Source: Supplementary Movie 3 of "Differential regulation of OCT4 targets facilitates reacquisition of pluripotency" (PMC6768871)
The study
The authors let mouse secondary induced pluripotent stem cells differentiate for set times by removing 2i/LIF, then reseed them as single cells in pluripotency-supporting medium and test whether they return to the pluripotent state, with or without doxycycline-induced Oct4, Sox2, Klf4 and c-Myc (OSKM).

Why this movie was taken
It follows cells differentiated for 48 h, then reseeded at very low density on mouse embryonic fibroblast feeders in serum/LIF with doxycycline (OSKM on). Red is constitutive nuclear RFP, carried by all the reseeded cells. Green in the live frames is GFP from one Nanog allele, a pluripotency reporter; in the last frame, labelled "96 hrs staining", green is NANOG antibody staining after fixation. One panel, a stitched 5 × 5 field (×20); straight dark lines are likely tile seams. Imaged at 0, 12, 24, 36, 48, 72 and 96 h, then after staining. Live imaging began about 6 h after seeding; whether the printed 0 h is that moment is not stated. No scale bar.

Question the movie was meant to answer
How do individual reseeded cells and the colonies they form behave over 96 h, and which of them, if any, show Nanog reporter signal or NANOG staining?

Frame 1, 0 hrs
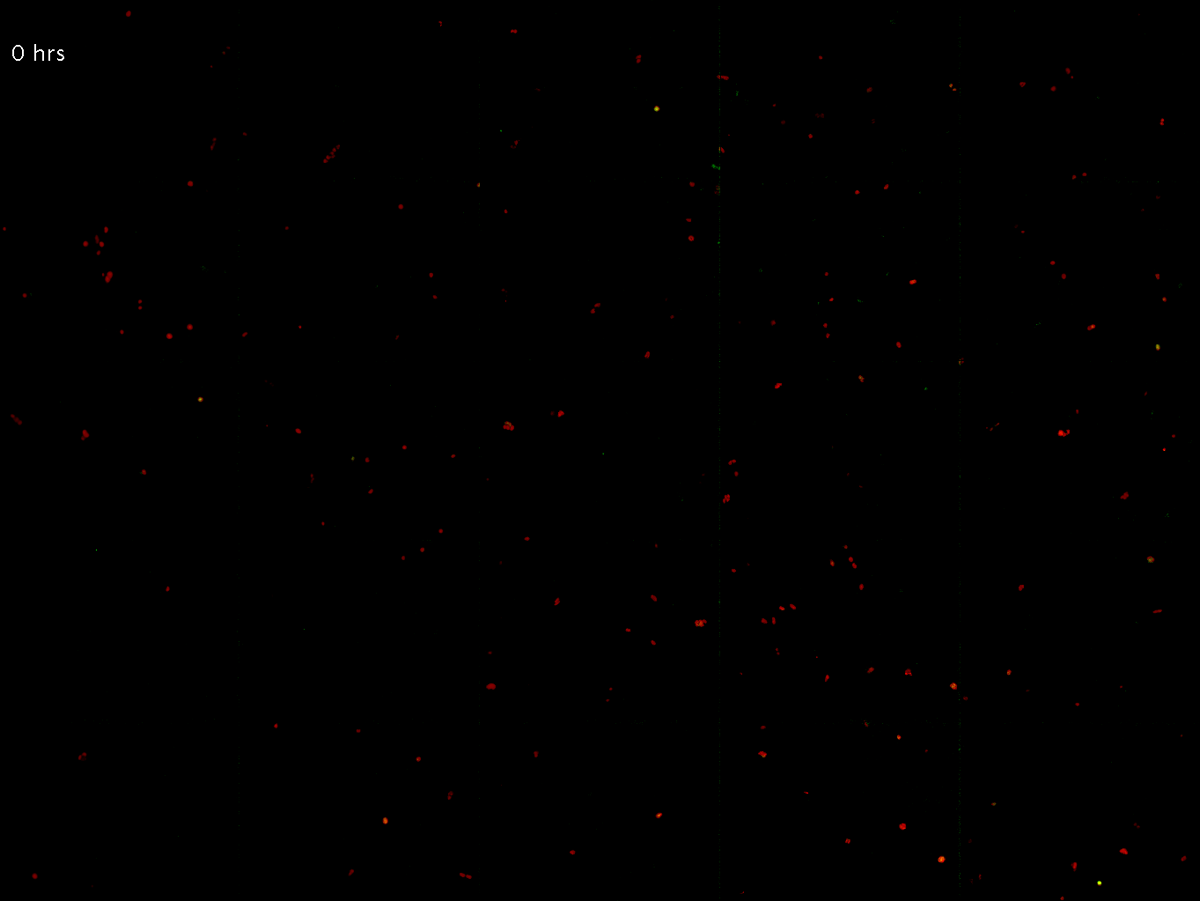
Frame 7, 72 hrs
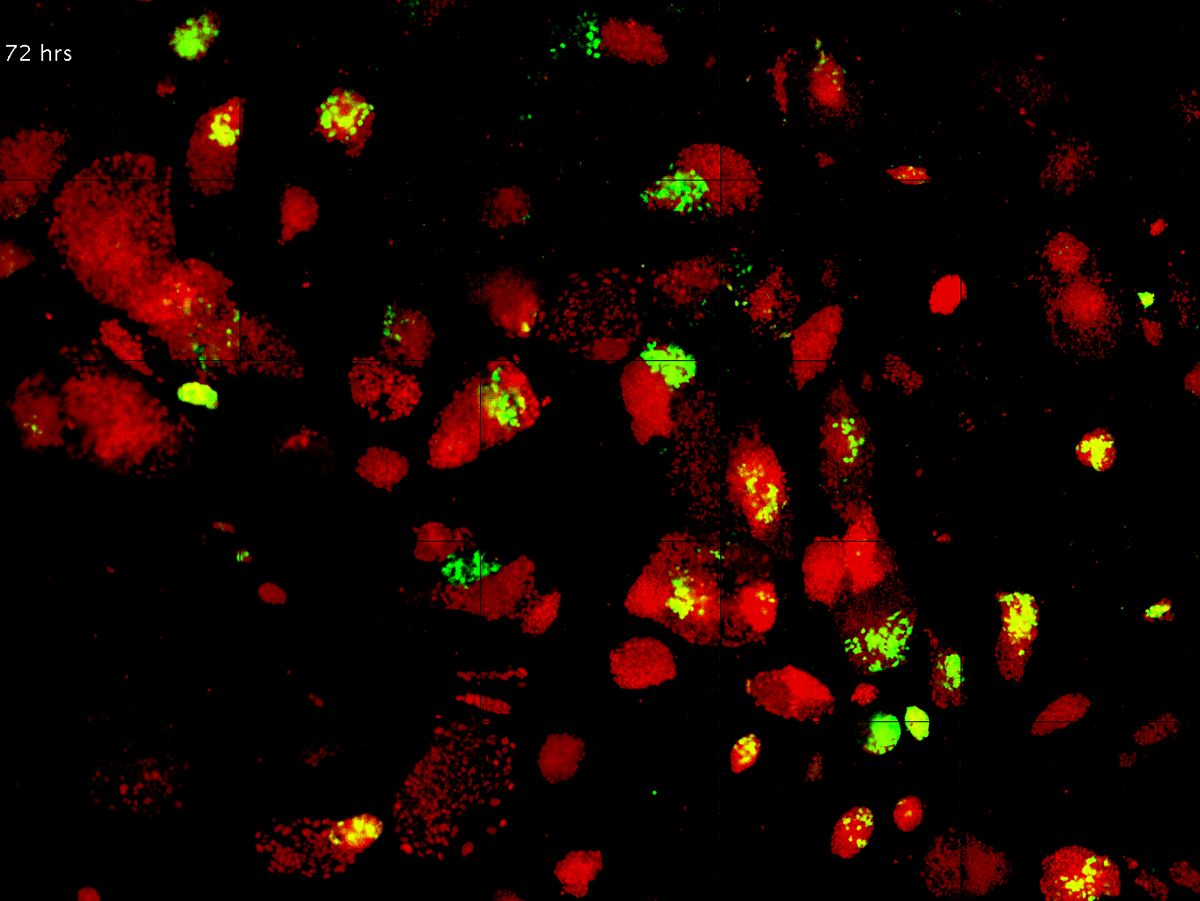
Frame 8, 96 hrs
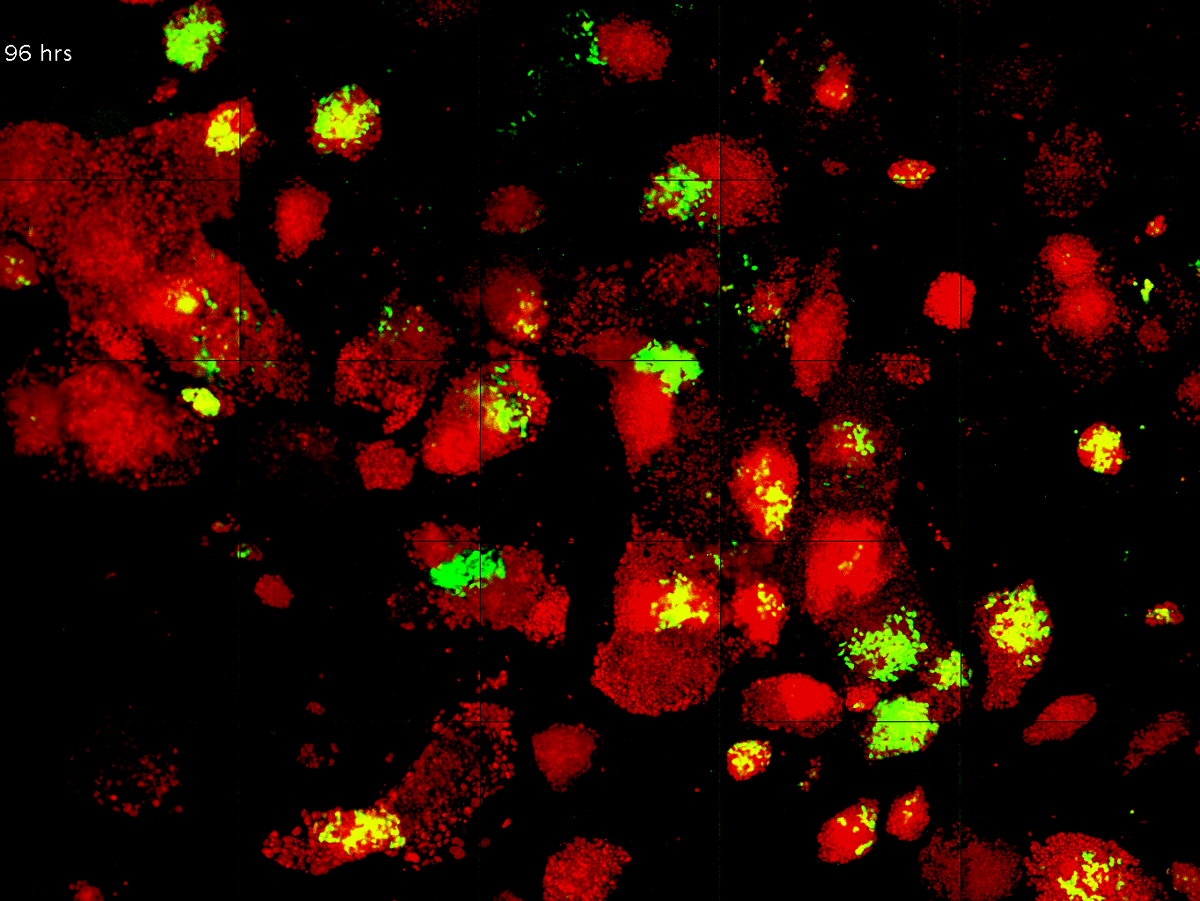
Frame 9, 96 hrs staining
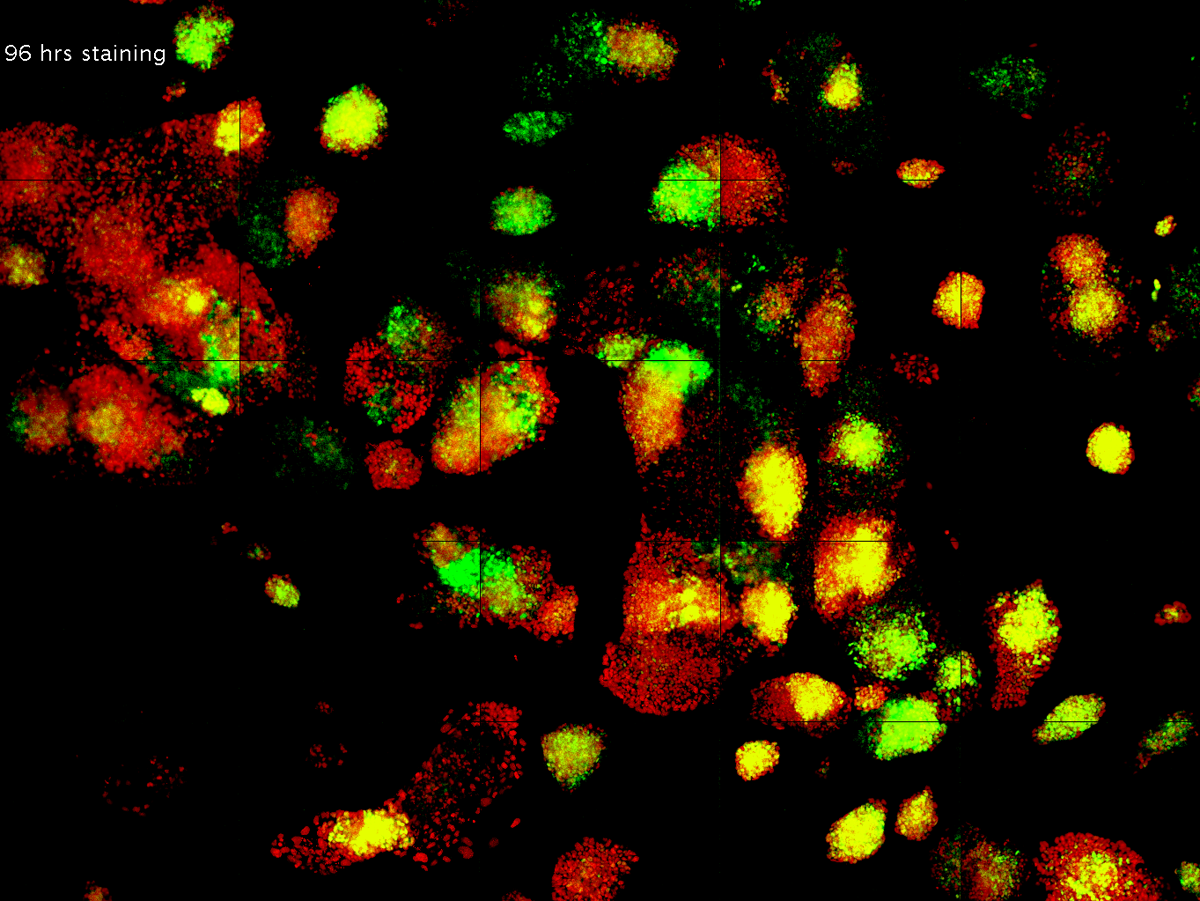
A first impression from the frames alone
NANOG staining stops at an RFP boundary that was visible 24 h earlier. Seen: at 72 and 96 h the colony has a dim-RFP half and a bright-RFP half with a fairly sharp border and almost no Nanog-GFP. In the staining frame NANOG fills the bright half and is nearly absent from the dim half, so a GFP-negative colony already held two domains with different fates. Inference: two unlike founders may have fused, with the constitutive RFP acting as an accidental clonal tag. Alternatively the RFP difference may reflect packing or thickness that goes with cell state. If clonal, the decision was fixed in the founder and did not cross the cell contact.

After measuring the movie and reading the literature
Only part of one colony regains NANOG
In one stem-cell colony, the pluripotency protein NANOG fills only the part whose red label was already brighter a day earlier; the colony probably formed when separate cell groups joined before 48 h, but most partly NANOG-positive colonies in this movie show no such joining, and the red label is not a reliable clone tag.

What cannot be tested comes first: frames are 6-24 h apart, NANOG is stained once, bright red is clipped, and nothing marks clones. Founder identity and mechanism therefore remain open.

What is seen is clear in one colony. Cells that had differentiated for 48 h were given the reprogramming factors again. This colony never shows the Nanog-GFP reporter, yet NANOG staining fills its bright-red domain (197.5, 99% of pixels positive) and not the west dim domain (3.8, 0.7%). Red at 72 h already predicts the stained area (AUC 0.94), better than distance from the edge (0.86). It is not simply two halves, because a dim negative fringe also lies south and east of the bright dome.

Its history suggests joining. At 18-36 h a north-east and a west group are apart; by 48 h they form one colony with the same bright-dim order. At 12 h, however, only one group lies at the north-east site, so the two may share a founder. Of four two-domain colonies followed by eye, three had separate groups earlier and one, S, did not. P and Q, the better-traced joins, keep a strong difference across the join: 96.6 against 3.5, and 204 against 15.8. In Q the NANOG side is the dimmer one in red, so red is not a dependable clone or fate tag.

The wider count narrows the claim. Among 38 GFP-poor regions, 26 are partly NANOG-positive. Nine of the 26 cover two or more separate 48 h objects, against 0 of 12 negative regions, but 16 of 26 cover one. Over these 26, edge distance predicts NANOG as well as red does (0.84 against 0.84-0.86). A compact centre with a differentiating rim is therefore the better general account; joining is favoured only for the index, P and Q. Thickness alone is unlikely, since dim regions elsewhere can be mostly NANOG-positive (14 of 36), and bleed-through is unlikely since the live frame shows no green.

Other movies give no sharp repeat; partly positive GFP-poor regions number 1 of 1, 6 of 8, 1 of 22, 0 of 3 and 0 of 0 in Movies 1, 2, 4, 5 and 6.

The paper plots partial NANOG area per colony (Fig. 1c), describes GFP-negative positive colonies as uniform (Fig. 2c), and acknowledges merging. Unequal exit from pluripotency and loss of clonality by merging are known. My judgement: a real mixed colony, a new case of a known kind, and modest interest.

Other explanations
1) One lineage that segregates into a compact NANOG-positive dome and a flat, differentiating rim; about 35% for the index colony and the more likely general account of partly positive colonies. For: distance from edge predicts NANOG as well as RFP across 26 regions (0.84 vs 0.84-0.86), 16 of 26 come from one 48 h object; colony S grows a NANOG-negative tail (6.5 vs 193) with no fusion seen; the index has a dim fringe on other sides; NANOG rises with RFP over the field, 14% to 97% of pixels. Against, for the index: separate groups at 18-36 h in matching positions, and RFP predicts far better than edge distance (0.98 vs 0.86).
2) Thickness alone with equal NANOG per nucleus; about 4%. Against: displayed NANOG differs about 50-fold, displayed RFP about 2-fold; 14 of 36 dim regions are mostly NANOG-positive. Not excluded: clipping, background subtraction, no confocal sections.
3) Bleed-through or display artefact; about 1%. Against: the same clipped-red dome has no green in the live 96 h frame; Q is NANOG-bright at low RFP; red nuclei in Movie 6 staining lack green. Acquisition settings may differ.

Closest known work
Nearest: PMC6768871 (source, opened): same experiment; plots partial NANOG area per colony and acknowledges merging. Left as new: the location of NANOG within a colony relative to an RFP border seen 24 h earlier, in one colony. PMC5399622 (passages opened): cells replated after 2i withdrawal give different colony outcomes because exit from naive pluripotency is asynchronous; same founder heterogeneity, no OSKM and no joined colonies. PMC6814789 (passages opened): human ES colonies lose clonality by re-aggregation and merging; same caveat, no NANOG domains. PMC8353490 (passages opened): barcoded mouse ES lineages show kin memory of Nanog/Sox2 state; no colony borders. PMC3798188 (search abstract only, not opened): single-cell lineages at exit from pluripotency. None of 6 searches returned a NANOG border at a joined-colony boundary; not exhaustive.

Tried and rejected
Went against my reading: 16 of 26 partly positive regions have a single 48 h object; edge distance does as well as RFP overall; colony S shows the pattern without fusion; Q reverses RFP polarity. My earlier sentence that joined colonies commonly look like this is withdrawn. Tracing to 0 h: ambiguous after drift correction. RFP as a general clone tag: rejected. Thickness only and bleed-through: disfavoured. Limits: watershed regions are approximate; the 5%, 60-grey-level and 40-px cut-offs are arbitrary; the same colony size was not matched in the 9/26 versus 0/12 comparison. Per-nucleus ratios at 72-96 h not attempted (clipping, overlap). Movie 6 has one large GFP+/NANOG+ colony although its description says it behaves like the movie in which none revert; noted only.

